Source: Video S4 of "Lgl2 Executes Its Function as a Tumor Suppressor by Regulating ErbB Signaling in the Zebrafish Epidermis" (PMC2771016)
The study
The authors compare the epidermis of zebrafish larvae lacking pen/lgl2, a gene of the basolateral cell polarity pathway, with that of wild-type siblings, using live imaging, antibody staining, expression profiling, inhibitors and double mutants.

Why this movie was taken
It is one of the time-lapse recordings of single basal epidermal cells, and shows a living lgl2 -/- larva at 5 days post fertilization; a wild-type larva was filmed with the same settings for comparison. The transgene tg(ΔNp63::Gal4,UAS::GFP) drives GFP in basal epidermal cells, so bright areas are GFP-labelled cells; it marks the cells and is not an activity sensor. Single panel, shown in greyscale, with no printed clock or scale bar. One frame per minute for 240 min (240 frames), played at 10 frames per second. The caption's "25×" is probably the magnification; pixel size and the exact body region are not stated.

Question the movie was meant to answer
What do the shape, outline and position of GFP-labelled basal epidermal cells do over time in a larva without lgl2 function?

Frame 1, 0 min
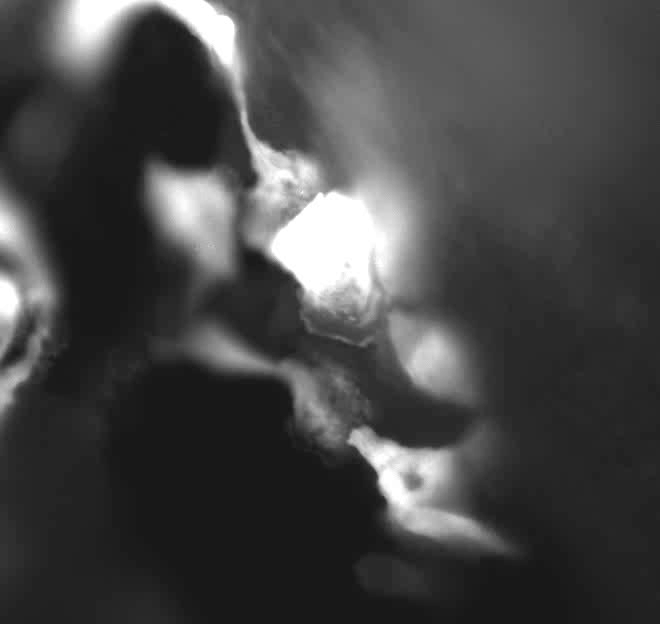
The epidermis here is a living sheet in which scattered basal cells carry GFP driven through ΔNp63, so individual cells can be followed among neighbours too dim to see. A zebrafish larva at this age has a two-layered epidermis: outer periderm over basal keratinocytes, which normally lie flat and polygonal, joined to each other by cadherin junctions and anchored to the basement membrane by integrin-based hemidesmosomes. Lgl2 acts at the basolateral cortex, opposing apical aPKC, and earlier work showed that pen/lgl2 mutants fail to form hemidesmosomes properly. The movie asks whether basal cells without it still hold their shape and place.

At the start, the labelled cells are strikingly unlike one another. One very bright cell is compact and angular, but a thin, ruffled-looking margin extends from one side, possibly a lamella, though it could belong to an underlying or overlapping cell. Nearby cells are stretched, one drawn into a long, narrow strand and another tapering to a blunt tip, suggesting loosened packing or tension. Several cells are blurred, so the tissue probably spans several depths, through body curvature or mutant unevenness. A single frame cannot show motility, and GFP brightness reflects expression and thickness, not activity.

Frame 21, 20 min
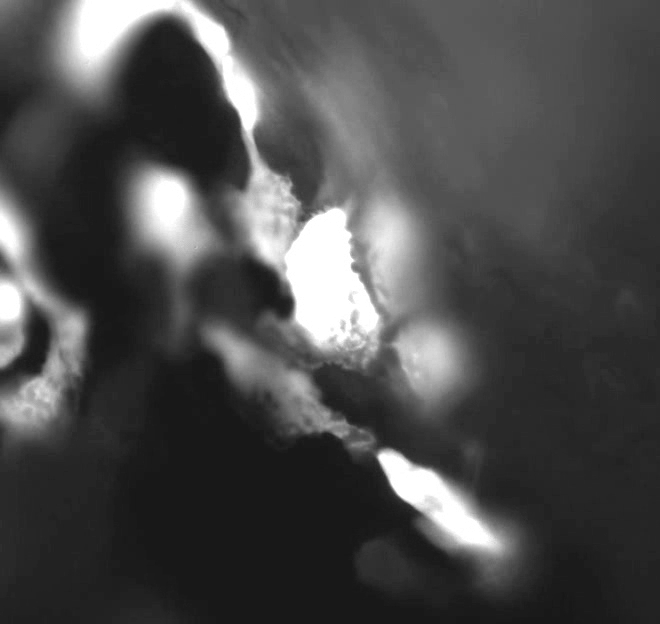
The basal cells are remodelling their edges and bodies within minutes, so this mutant sheet is not holding a fixed polygonal packing. The brightest cell narrows from a broad, angular shape into an elongated one. Its smooth thin margin gives way to a short, pitted, ruffled fringe, and its opposite flank becomes scalloped. Because the fringe stays with this cell as it reshapes, it is more likely its own protrusion than an overlapping neighbour, though a dim lobe beside it remains ambiguous.

Neighbours change differently: the tapering cell draws in its blunt tip and compacts into a brighter spindle, while the adjacent cell thickens and reaches toward it with a lacy end. GFP-rich cell body also spreads into the thin strand. These separate behaviours argue against whole-larva drift alone, although focus shifts contribute. Probably, actin-driven protrusion and actomyosin contraction are acting on weakly anchored cells. The compacting cell's brightening likely reflects thickness, and no cell has clearly left its neighbours.

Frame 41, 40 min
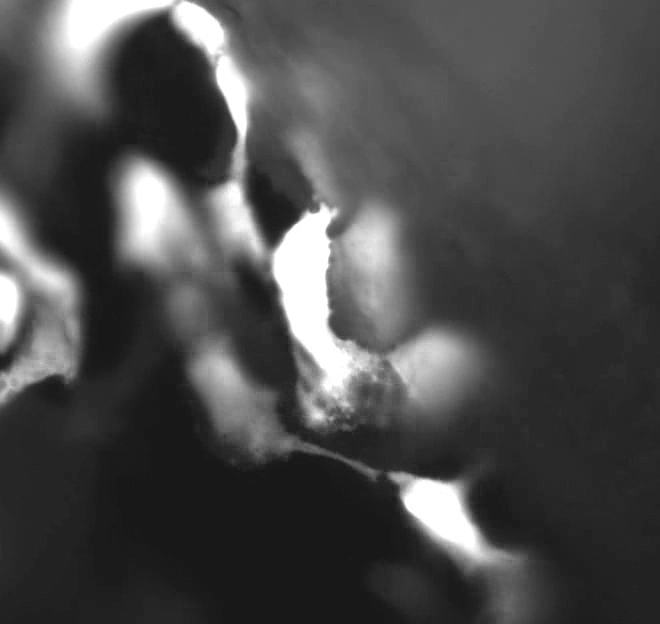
The brightest basal cell is polarising: protrusion now concentrates at one end while its body is drawn into a narrow column. Its short fringe grows over the 20 minutes into a broad, thin, pitted lamella that first fills the dark space ahead, then fans toward the rounded neighbour. The opposite end stays put with a few spiky points, so the cell has stretched rather than moved away. The dim lobe noted earlier seems to merge with this sheet, so it was probably the same cell's. Actin assembly at the front, with GFP-filled cytoplasm flowing into it, would explain this; such a front resembles a migrating keratinocyte's.

Other contacts hold under apparent strain. The lacy cell draws back and its end thins to a long tether still reaching the spindle cell, which shortens into an angular, many-pointed body. That suggests cell–cell adhesion outlasts weak substrate anchorage, though neither is labelled. Full detachment has not been seen.

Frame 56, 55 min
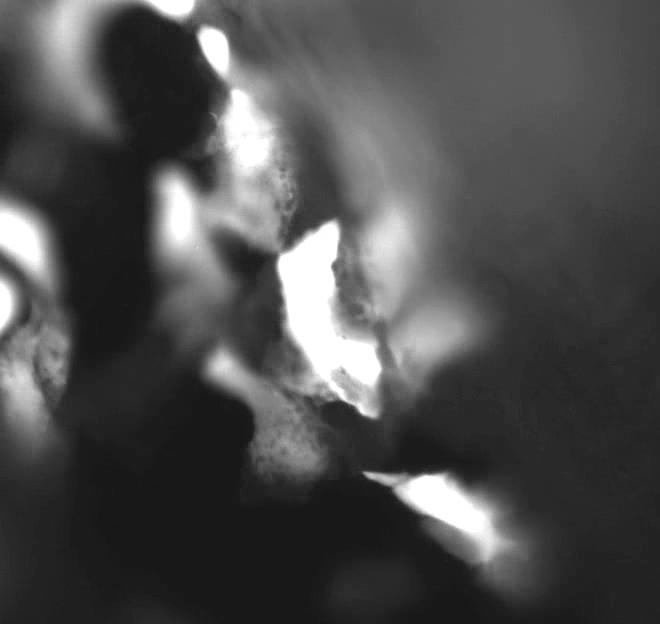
The basal cells keep protruding without committing to one direction. The brightest cell's fan does not carry it forward: by 45–50 min it has thickened into a foot against the rounded neighbour. Ruffles then shift toward the lacy cell and largely fold back by 55 min, as a smaller fringe appears on the opposite flank. The rear barely moves, suggesting protrusions that fail to gain lasting adhesion, probably through weak integrin anchorage.

The lacy cell does shift, spreading a thin, pitted front toward the spindle cell while its rear narrows into a tail. The tether shortens and thins until no link is visible by about 52 min, through rupture or thinning below detection. The spindle cell's tip does not recoil, so my earlier reading of strong strain now looks doubtful.

Meanwhile the strand broadens into a lacy-edged cell as its bright cell body moves in, so the stretched form was transient.

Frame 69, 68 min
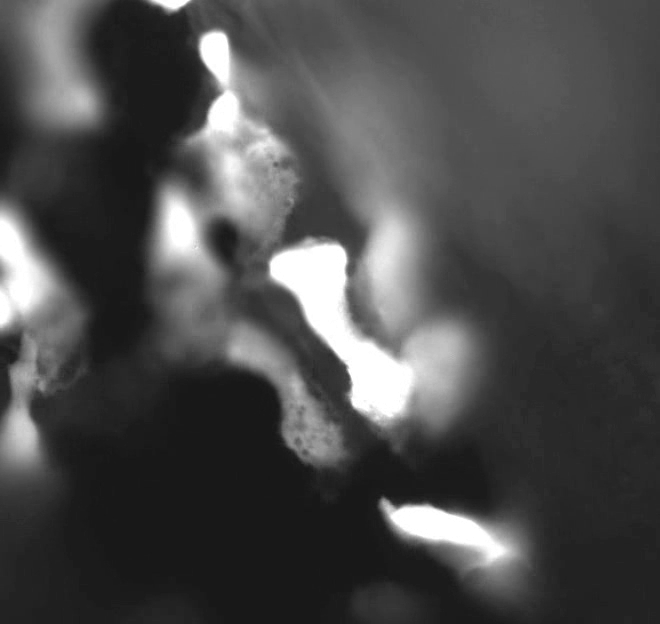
The brightest basal cell now pulls its mass toward the end beside the rounded neighbour. Its fringe facing the lacy cell is gone by about 59 min, opening a dark gap, and its other flank fringe fades by 66 min. Meanwhile the front thickens into a ruffled club, the middle thins to a waist, and the rear, previously almost fixed, loses its point and draws forward slightly. Cortical actomyosin probably squeezes cytoplasm into the front; the front tip gains little ground, so this is redistribution more than migration.

The lacy cell creeps the same way as its tail shortens and blunts. Its thin front narrows and acquires rounder dark holes, perhaps vacuoles or gaps in a thin sheet. The former strand cell flattens into a broad, pitted sheet while its brightest part shrinks to a knob beside the compact cell. The spindle cell slims and swivels, and its tip sends up a brief faint process near 59–62 min. Some shared drift is possible, but these differing shape changes are cell-autonomous or locally driven.

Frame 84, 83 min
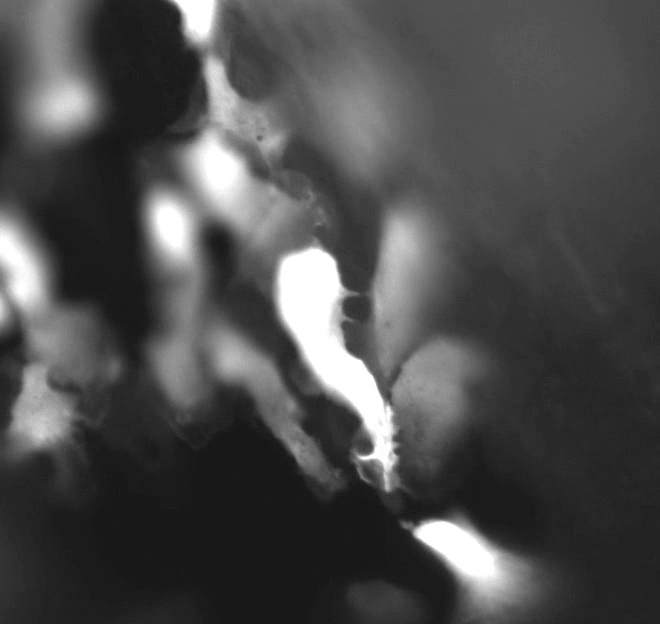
The brightest basal cell reverses its polarity of mass: the club described at 68 min proves temporary. Its front narrows from about 76 min as the waist fills and the rear becomes the thicker end. A thin sheet balloons from the front tip by 80 min, then by 83 min is reduced to bright ribs and loops around dark gaps. A fringe on the flank facing the elongated neighbour likewise shrinks to two threads spanning the gap. These resemble retraction fibres held at remaining adhesion points, so protrusion probably outruns stable anchorage, although focus also shifts.

Other cells cycle too. The compact cell beside the former strand cell spreads into a dimmer, pitted sheet, its GFP probably diluted by thinning, while the strand cell's broad sheet gives way to a rounder body. The spindle cell extends a point until about 78 min, then shortens and withdraws it; the lacy cell's front narrows, then advances. Shape is changing faster than position.

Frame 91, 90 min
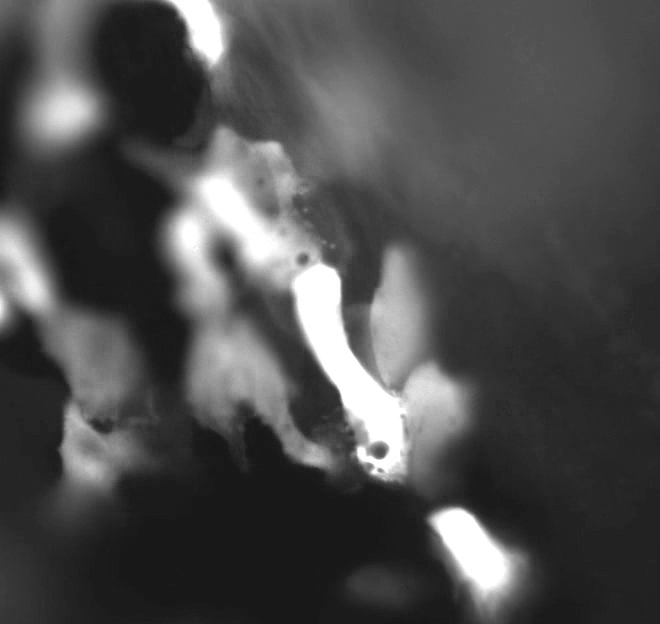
The brightest basal cell reverses again: within 7 minutes its mass returns to the front, so the rear-heavy state also proves temporary. Its rear narrows and edges forward while the front thickens into a blunt club whose tip gains no ground, as expected if cortical contraction pushes cytoplasm forward without lasting adhesion. The flank threads disappear by 85 min, and a faint veil then spans the gap to the elongated neighbour, so they may have been ribs of a thin sheet rather than retraction fibres. A ragged fringe erupts on the opposite flank at 84–86 min and has mostly folded back by 88 min.

Round, GFP-excluding holes appear by 88 min in this cell's front and in the cell touching its rear. They could be fluid-filled vacuoles, perhaps macropinosomes from closing ruffles, or gaps in thin cytoplasm. The latter cell's margin also breaks into dots by 90 min.

Farther back, a pitted cell separates from its very bright neighbour and broadens. The lacy cell's region widens too, though overlap and refocusing confuse its outline.

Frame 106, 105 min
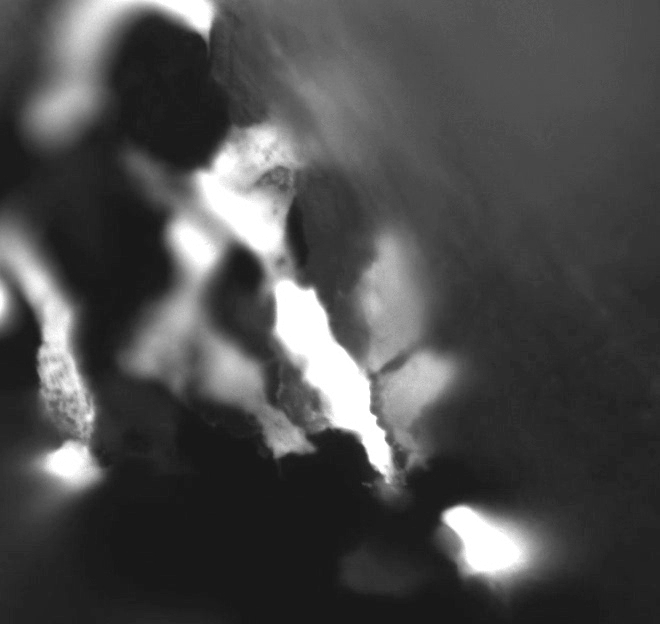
The brightest basal cell reverses polarity again, so the front-heavy state lasted only minutes. Its round holes travel with the club, shrink and are gone by about 100 min, while the front tapers into a scalloped spike and the rear thickens. Closing macropinosomes or sealing gaps in thin cytoplasm could explain this. A ribbed veil spreads from the flank facing the lacy cell from about 98 min and remains at 105 min.

Neighbours mostly contract or part. The cell at its rear loses its dotted margin and draws into a brighter body with a narrow neck, yet keeps its single round GFP-excluding spot throughout, so that one is longer-lived than the holes in the club. The widened lacy region resolves into two lobes, probably two overlapping cells; one narrows to a stalk whose foot fans out at 98–102 min. Beyond them, a broad cell shrinks to a pitted column and its neighbour compacts.

A dark cleft opens between the elongated and rounded neighbours, suggesting loosened contact, though an unlabelled cell could fill it. The front gains nothing, but the brightest cell's rear creeps forward slightly while the two flanking neighbours do not, so slow displacement runs beneath the faster shape changes.

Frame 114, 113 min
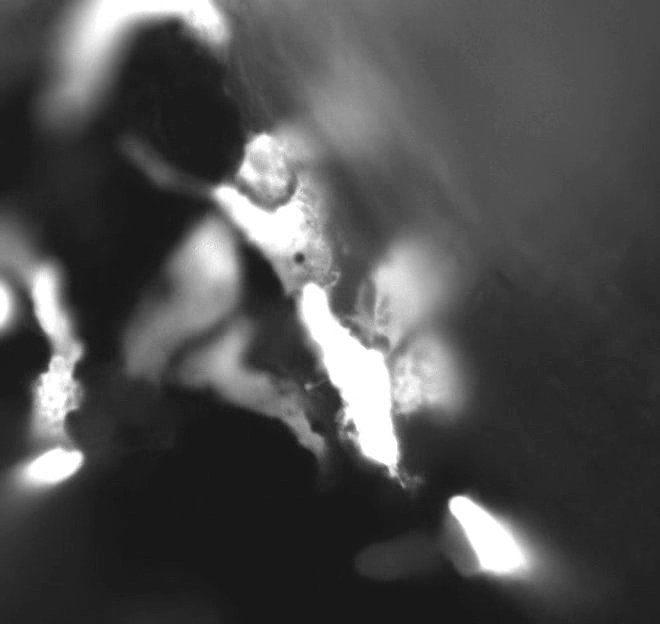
The brightest basal cell turns a thin protrusion into a short-lived side bulge, then abandons it. Its veil toward the lacy cell thickens into ruffles by 108 min, and cell body fills its base by 109 min while the outer edge collapses into small loops. By 112 min the bulge is withdrawn, leaving a curved thread in the gap, perhaps a retraction fibre. Its rear has narrowed and its mass has moved frontward again, with little gain at the tip. Actin probably opens the sheet and actomyosin contraction empties it before firm adhesions form.

The cell at its rear spreads a pitted margin from 108 min. One round GFP-excluding spot there persists through 113 min, favouring a vacuole over a transient gap. The elongated neighbour extends a veil toward the brightest cell that breaks into ribs by 112 min, while the rounded neighbour retracts its tail.

A dark cleft now divides the two lacy-region lobes, supporting two cells; the stalk's fanned foot tapers. Protrusion remains widespread, without wholesale migration.

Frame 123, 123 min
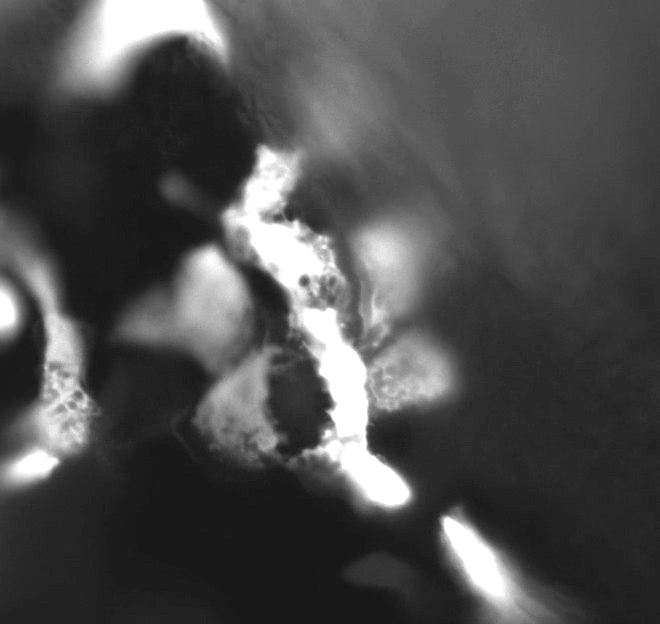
The brightest basal cell repeats its bulge-and-retract cycle, this time at the front, and gains ground. Small loops on its flank at 114 min are replaced by a thick foot by 116 min, which spreads toward the stalked lacy-region cell. The foot develops GFP-free holes by 121 min and collapses into a ragged fringe by 123 min, leaving a blunt tip beyond a narrow waist. That fits actin-driven spreading followed by cortical contraction pushing cytoplasm into the tip. The tip ends about a third of the cell's starting length farther on and the rear follows by about a quarter, while the elongated and rounded neighbours shift slightly the other way, so this advance is the cell's own and not tissue drift.

The stalked cell pulls in its stalk and rounds up into a wedge by 118 min, then puts out a faint, thin veil on its far side. Between the two cells a rounded dark space opens, perhaps occupied by an unlabelled cell.

In the cell at the rear, the GFP-excluding spot persists and is joined by others by 123 min, strengthening the vacuole reading. That cell also closes the cleft to the compact cell behind it, so contacts re-form as well as loosen. Farther back, the pitted column opens into a coarse net.

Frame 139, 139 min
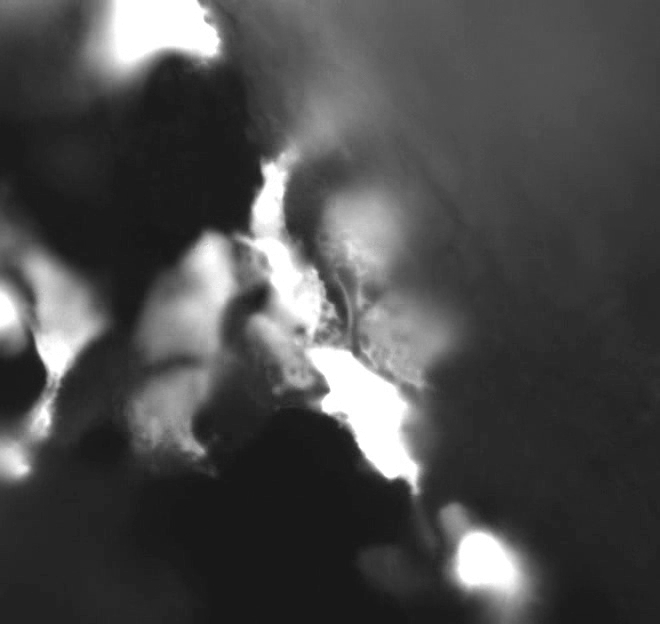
The brightest basal cell now gathers itself up, ending the stretched phase. Its ragged foot pulls away from the stalked lacy-region cell by about 128 min, leaving the front tip as a knob on a thin neck. The knob empties into the body by 134 min, the tip becomes a spike, and the rear draws forward by about 0.4 of the cell's starting length until the cell is a short wedge at 139 min. Actomyosin contraction would explain this. A faint thread then runs ahead of the spike, perhaps a retraction fibre. The front gives back some ground, but the step is not undone: the rear, long behind the border between the elongated and rounded neighbours, has now reached it. Those neighbours hardly move, so stretching forward and then retrieving the rear has carried the cell past them, which is slow crawling and not shortening alone.

As that rear withdraws, a looped veil appears beside it at 131 min and fills into a solid lobe by 139 min. It seems to come from the cell behind, which narrows meanwhile, though overlap leaves its owner uncertain. That cell's GFP-excluding spot persists through at least 136 min and moves forward too, as if its cell follows.

Elsewhere, the spindle cell rounds up, the two lacy-region cells touch and then part again, and the netted cell refills before narrowing to a stalk.

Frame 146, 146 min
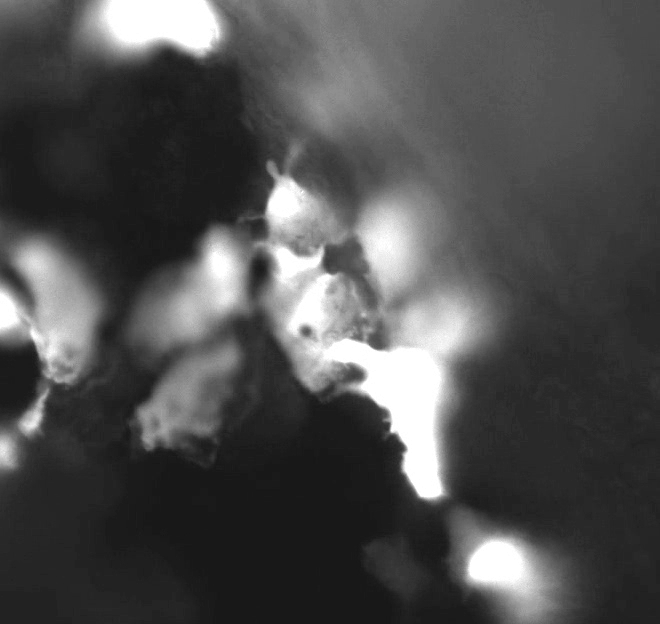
The brightest basal cell keeps its mass but reshapes its rear instead of stretching forward again. Its blunt rear extends into a hook over the cell behind by 143 min, enclosing a dark notch, while a broad shoulder builds on one flank and the front narrows. The faint thread ahead breaks into a dot by 144 min and vanishes, as a retraction fibre might.

The cell behind changes most after 143 min: its bright column flattens into a broad, dimmer body with a thin, pitted margin, so its GFP is probably diluted by thinning. The uncertain lobe now looks continuous with this body, supporting its ownership, and the GFP-excluding spot persists, strengthening the vacuole reading.

The compact cell farther back becomes distinct from it, rounding up with short finger-like processes as a dark gap opens beside their border. Local contraction with weakened contact could explain this, though a focus shift, which blurs flanking neighbours, may exaggerate it. The cleft between the lacy-region cells also widens.

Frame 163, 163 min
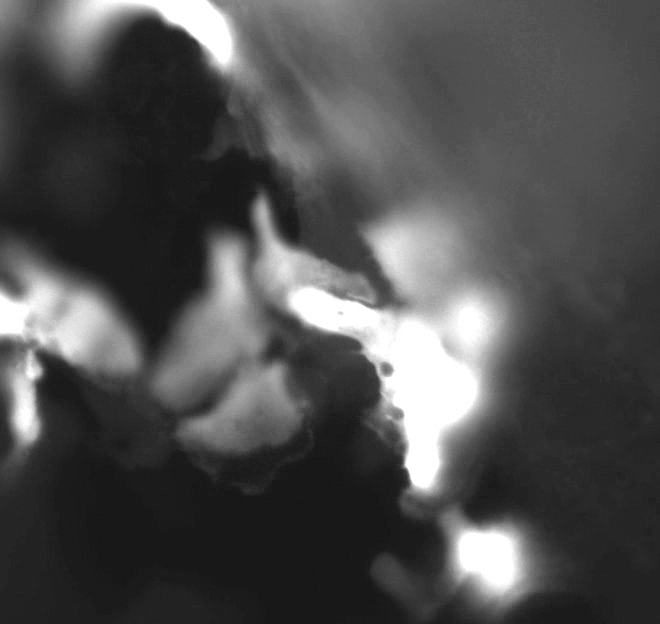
The cell behind the brightest basal cell reverses its flattening and closes up on it: by 152 min its broad, dim body has gathered into a brighter column, then it narrows to a slim bar by 163 min, probably through cortical contraction. Its GFP-excluding spot survives this reshaping, strongly favouring a vacuole over a gap, and is carried toward the brightest cell, farther than the flanking neighbours shift. A looped veil, probably this cell's, opens beside the brightest cell at 155–157 min, breaks into strands by 160 min and shrinks to a ragged fringe.

The compact cell withdraws its finger-like processes by about 155 min, reseals against the narrowing cell, then draws out one smooth process on its free side. The loosened contact at 146 min was therefore reversible.

The brightest cell pulls in its hook and rounds up, holding its place. By about 158 min its front is bridged to the spindle cell by a dim process, probably the spindle cell's, so a new contact may form there. Across the gap, the lower cell of the probable lacy-region pair spreads a very thin, rimmed lamella from 155 min, and its body widens behind it by 163 min. This protrusion, unlike most, is followed by some local spreading.

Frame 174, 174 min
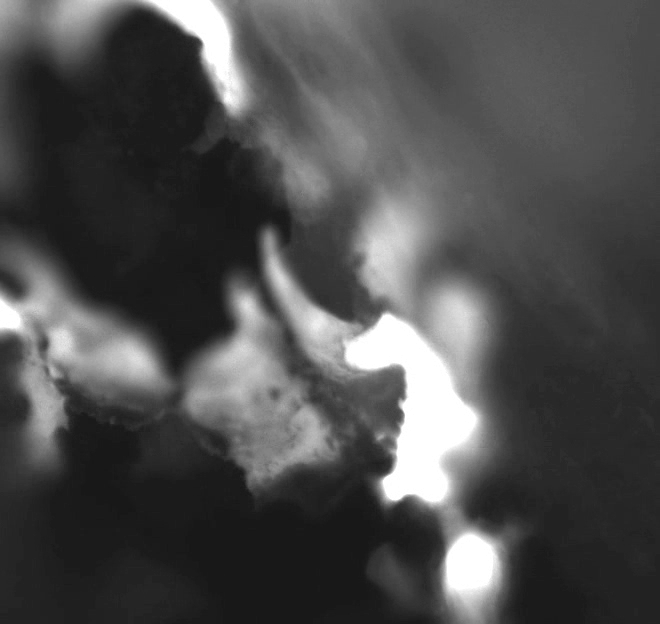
The two lacy-region cells close the gap between them. The upper one ruffles across the cleft by 167 min, the borders meet or overlap by 169 min, and by 174 min they form one pitted sheet with a thin veil reaching toward the brightest cell. Adhesion could have re-formed, but no border is visible, so overlap or a single folded cell is again possible.

The cell behind the brightest one contracts further: its bar shortens from the free end into a blunt hook pressed against the brightest cell. The compact cell stays beside it, drawn into a curved taper with a fibrous edge, as if adhesion were transmitting the pull. The GFP-excluding spot reaches the free margin, shrinks to a small notch by about 171 min and is lost by 172 min, as if the vacuole emptied or closed at the edge, though thick cytoplasm could hide a remnant.

The brightest cell's narrow front becomes a thicker, two-lobed foot with little advance, still bridged to the compact, rounded spindle cell; GFP-poor pits there at 169–170 min soon fill. The formerly netted cell, on the far side of the lacy-region pair, spreads a ragged margin toward it, so spreading and contraction continue side by side.

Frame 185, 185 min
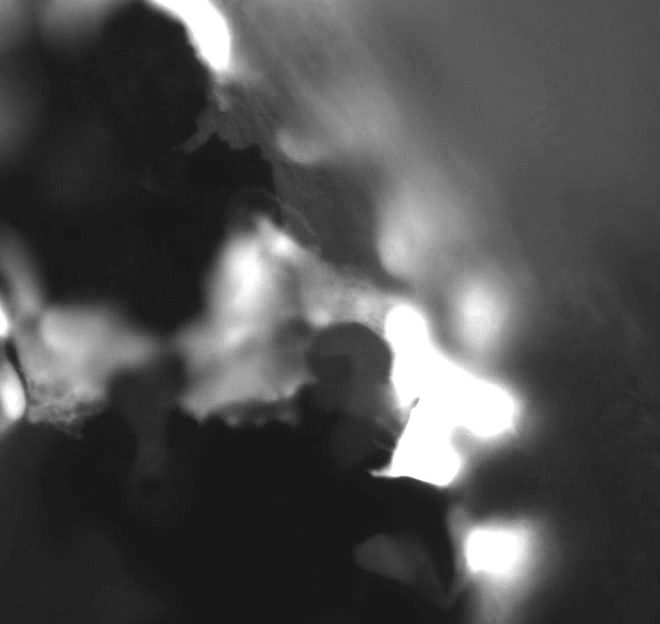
The two lacy-region cells part and then close up again. A dark, arched seam appears between a brighter upper body and the pitted lower sheet from about 176 min and is sharpest at 179–181 min. It supports two cells over one, though a fold could look similar. By 185 min the seam has blurred as the upper body thickens and the lower edge becomes scalloped, partly through refocusing.

The compact cell loses its taper after 181 min and spreads into a dim band bridging this pair and the brightest cell, with fine threads along its free edge, perhaps retraction fibres.

The brightest cell's front draws out a spike from 178 min that is longest near 183 min, then shortens, while its outer flank bulges. The attached hook straightens into a knob, and a narrow slit at 185 min may mark the border between the two cells. The faint veil beside them gives way to a smooth, rounded dark profile, possibly an unlabelled cell. Contacts keep rearranging without clear migration.

